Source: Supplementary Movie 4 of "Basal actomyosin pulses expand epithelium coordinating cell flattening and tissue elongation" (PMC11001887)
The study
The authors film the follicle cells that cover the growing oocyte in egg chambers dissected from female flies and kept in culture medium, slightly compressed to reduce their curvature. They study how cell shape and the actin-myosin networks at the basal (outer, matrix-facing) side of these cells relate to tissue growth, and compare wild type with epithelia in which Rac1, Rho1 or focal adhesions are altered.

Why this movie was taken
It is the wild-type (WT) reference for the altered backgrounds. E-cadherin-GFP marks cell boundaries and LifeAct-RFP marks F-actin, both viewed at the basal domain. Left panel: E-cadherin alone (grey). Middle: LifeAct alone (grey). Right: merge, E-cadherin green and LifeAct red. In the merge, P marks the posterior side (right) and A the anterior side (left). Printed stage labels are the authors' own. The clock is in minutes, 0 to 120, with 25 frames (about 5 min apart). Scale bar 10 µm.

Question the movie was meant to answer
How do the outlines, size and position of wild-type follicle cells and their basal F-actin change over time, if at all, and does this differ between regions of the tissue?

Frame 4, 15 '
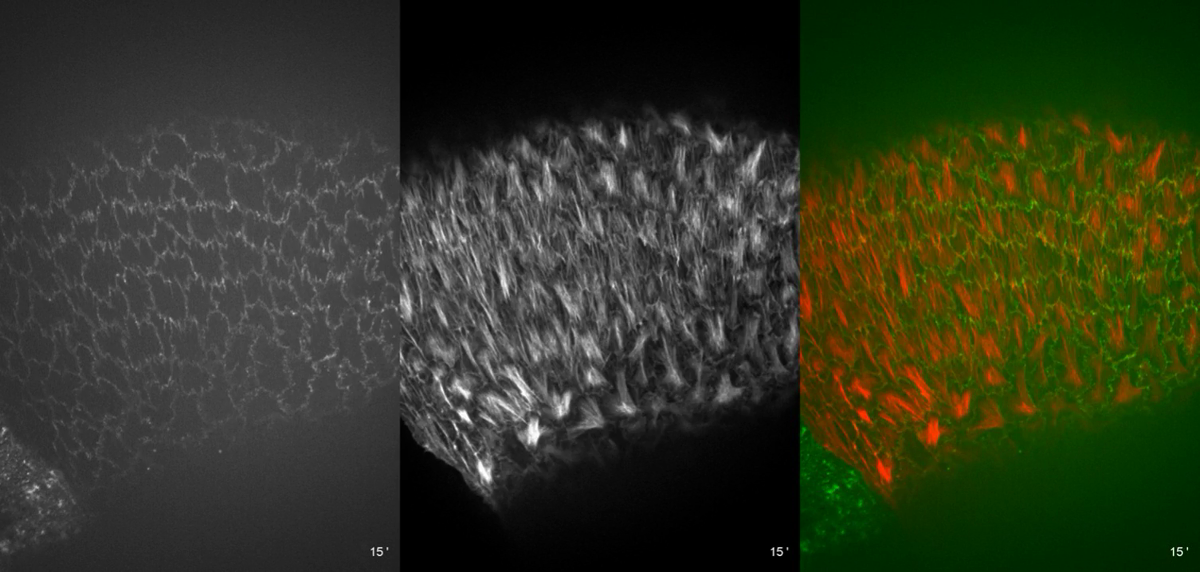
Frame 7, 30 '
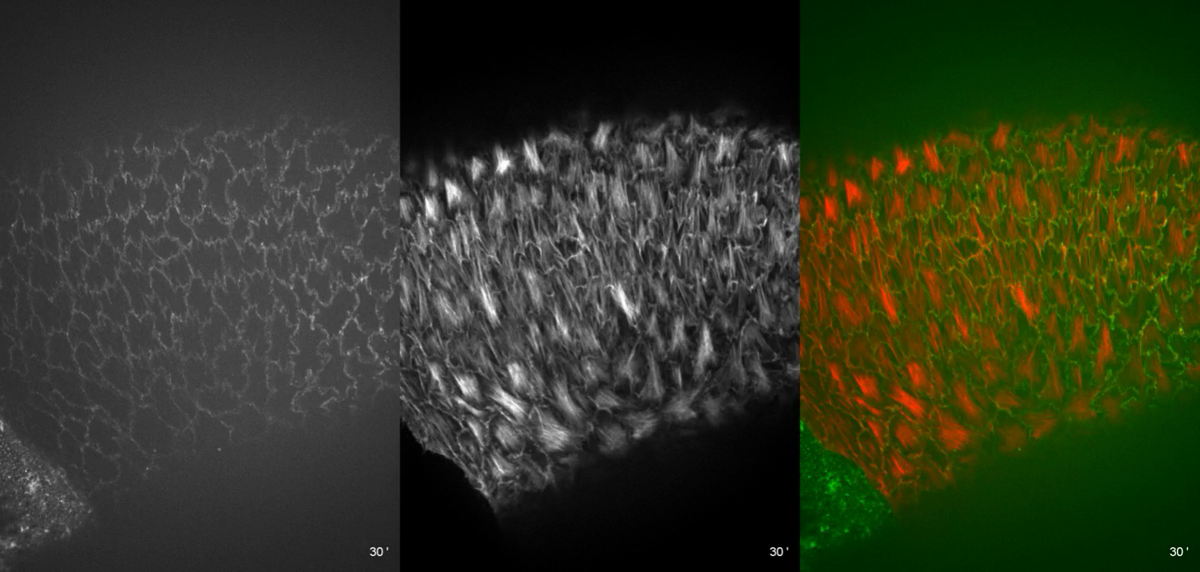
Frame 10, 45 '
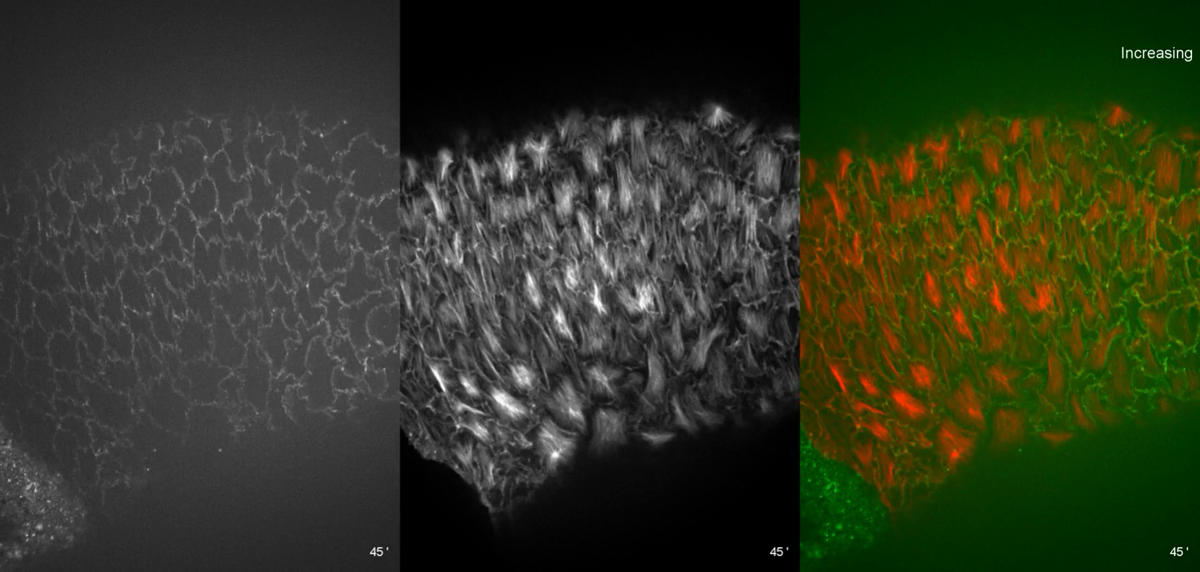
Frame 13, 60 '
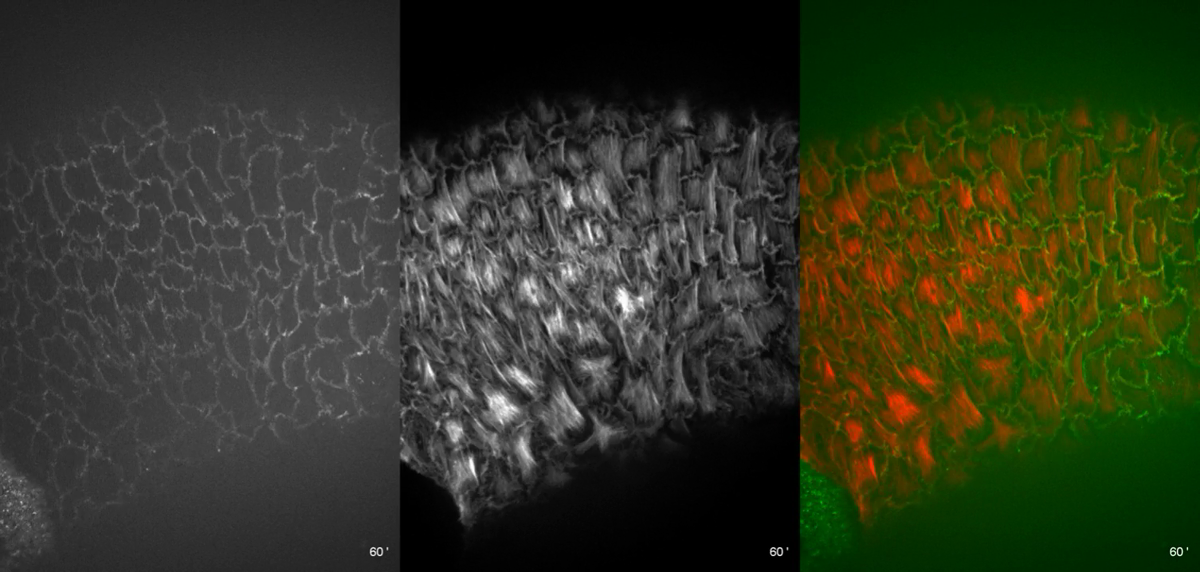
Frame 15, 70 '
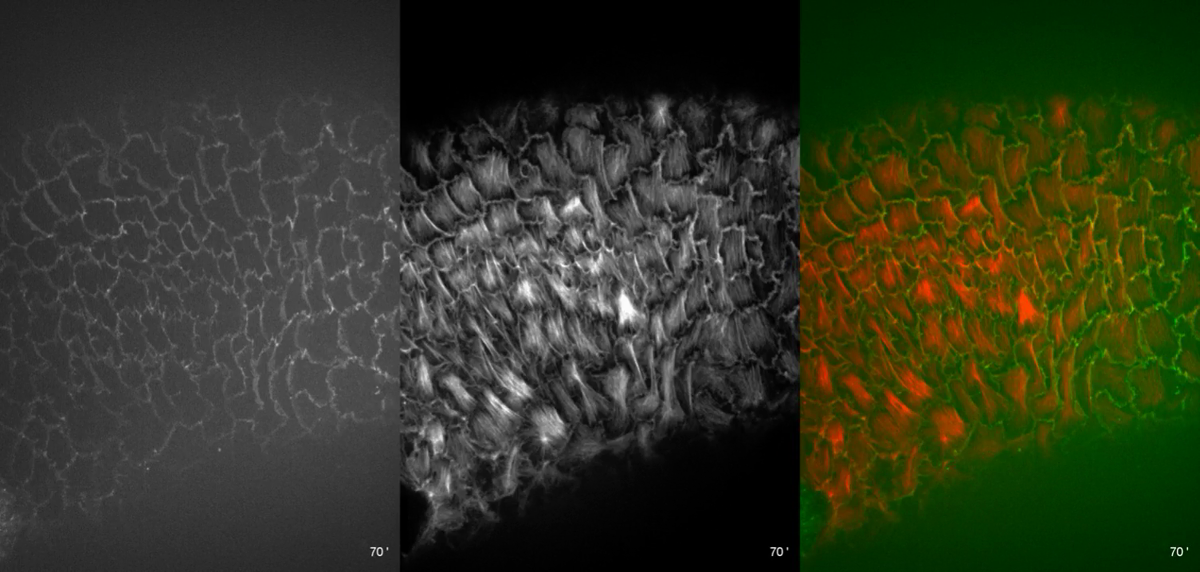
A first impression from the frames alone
Basal enlargement from the posterior is preceded by tissue-wide shrinkage and border crumpling. Seen: outlines are regular at 0', crumple and shrink from 5' to 45' (posterior median about 105 to 60-80 µm² in the notes), then posterior cells unfold from about 55-60' and exceed their starting size by 75-80'. Wide outlines appear later along one margin and, by 110-120', up to the island's posterior edge. Inference: this looks like a two-phase programme, with a contraction or slackening phase that stores excess border and then a directional release. The background asks only whether shapes change and does not predict the biphasic order. Transport of already wide cells accounts for part of the apparent spread.

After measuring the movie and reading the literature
Cells crumple and dip modestly before widening
Cells at the back of a fly egg chamber crumple their edges and later widen, as the source paper reports; in this one movie areas first dip by roughly 10-20 percent in most regions measured, less than the first reader's 25-45 percent, and no measured posterior patch in four other movies fell more than 5 percent below its starting area.

Two tests the first reader asked for did not support the stronger story. Enlargement onset shows no significant posterior-to-anterior order (rho = -0.33, p = 0.17, n = 19, sign opposite to expectation), a weak test because the earliest cells lie off the edge. A prior minimum is not general: 7 of 19 enlarging cells dip by more than 20%, and 7 show no dip. Myosin and uncompressed tissue cannot be examined here.

The crumpling is real to the eye and in tracked cells. Posterior outlines become lobed from about 10' and smooth after 55'; circularity of 15 tracked cells falls from 0.68 to 0.57, while 16 island cells hardly change before 60'. An independent segmentation shows only a weak fall. Widening follows at the posterior and upper margin.

The reader's size drop is inflated. A fixed window gives 109 to 59 µm², but cells move through it and crumpled cells are split. With identities kept, 15 posterior cells lose at most 19% of summed area, and moving patches lose 15-24% before partial or full recovery, the lower patch 33% without recovery. A dip nevertheless remains in regions that later widen: the upper lateral group goes 0.82 then 1.28. Nine of 19 enlargers dip beyond the 5th percentile of simulated jitter. Non-enlargers dip at least as much (26 of 36 below 0.8), but sorting cells by start area biases that comparison. The largest loss is in the island, 0.54 by 120', where late frames are blurred.

In other movies, 0 of 4 posterior patches fall more than 10% below start. Movie 1, the only other wild type measured, dips from 1.12 to 0.97 before rising, which is partial support; the Paxillin posterior patch dips 5%, its more anterior patch 12%, and the Rac1DN and Rho1DN patches do not shrink.

The source paper already defines ruffling, increasing and spreading, plots falling circularity, rising perimeter and unchanged area (Fig. 1), draws the posterior start and non-wave cells (Supp. Fig. 2), marks ruffling in this movie (Fig. 3a) and calls ruffles a membrane reservoir. PMC11175506 is the nearest outside case of shrinkage with folding. What is left is a modest dip in one egg chamber, in which mounting, depth, rolling or real compaction are not separated, and an island whose compaction may be passive or active.

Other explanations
1) Contraction or slackening is a required first phase that stores border. For: 9 of 19 enlargers beyond simulated jitter; regional dips of 15-24%; one track about 117-59-140-210 µm². Against: 7 of 19 enlargers show no dip; non-enlargers dip at least as much (26 of 36 below 0.8), though this comparison is biased because the groups were defined from start area, so an overlarge start makes a non-enlarger with a deep dip; Rho1DN, which the paper says ruffles, shows none (1.0 to 1.2). Required contraction about 12%; the reservoir idea without contraction is the paper's and remains open in this movie.
2) Fixed-window sampling and splitting of crumpled cells inflate the fall. For: 46% in the box against 19% in summed tracked area. About 90% as a contributor, not the whole.
3) Mounting, depth or rolling gives the early sheet-wide component. The plane is about 1 µm inside the basal surface under slight compression; the sheet moves sideways at 20-40'. Sharpness is steady to 80', against simple defocus. About 40%, untested.
4) Transport alone explains the spread. Contributes along the margin; tracked cells and patches also widen, so not sufficient.

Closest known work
PMC11001887 (source, opened): same crumple-then-widen sequence, posterior start and reservoir idea; it reports no significant area change during ruffling. PMC11175506 (opened, passages): Drosophila histoblasts whose apical surface shrinks while growing junctions fold by buckling; it shares shrinkage with border folding, but concerns the apical side of another tissue and junction growth. Left beyond these: a modest dip in one egg chamber and compaction of a non-widening island, both of unknown cause. PMC7263567 and PMC7174421 were seen only in search listings and not opened.

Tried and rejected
My first version said enlarging cells mostly widen without shrinking and dip only at jitter level; the counts (9 of 19 beyond simulated jitter) and the upper lateral group (0.82 then 1.28) speak against that, so it is withdrawn. Also withdrawn: that the island shrinks before any neighbour widens (several enlargers pass 1.25 times their minimum by frames 5-10), and that shrinkage predicts not widening (groups defined from start area). Fixed-box medians rejected as cell shrinkage. Solidity too noisy. First onset table with edge cells rejected, redone in a check. Forward tracks touching the right edge merge into false huge areas and were excluded. The first multi-movie run stopped after Movie 1; the rest were run to frame 21 with fewer flow iterations. The jitter simulation assumes independent errors; lasting label errors would make it too narrow.

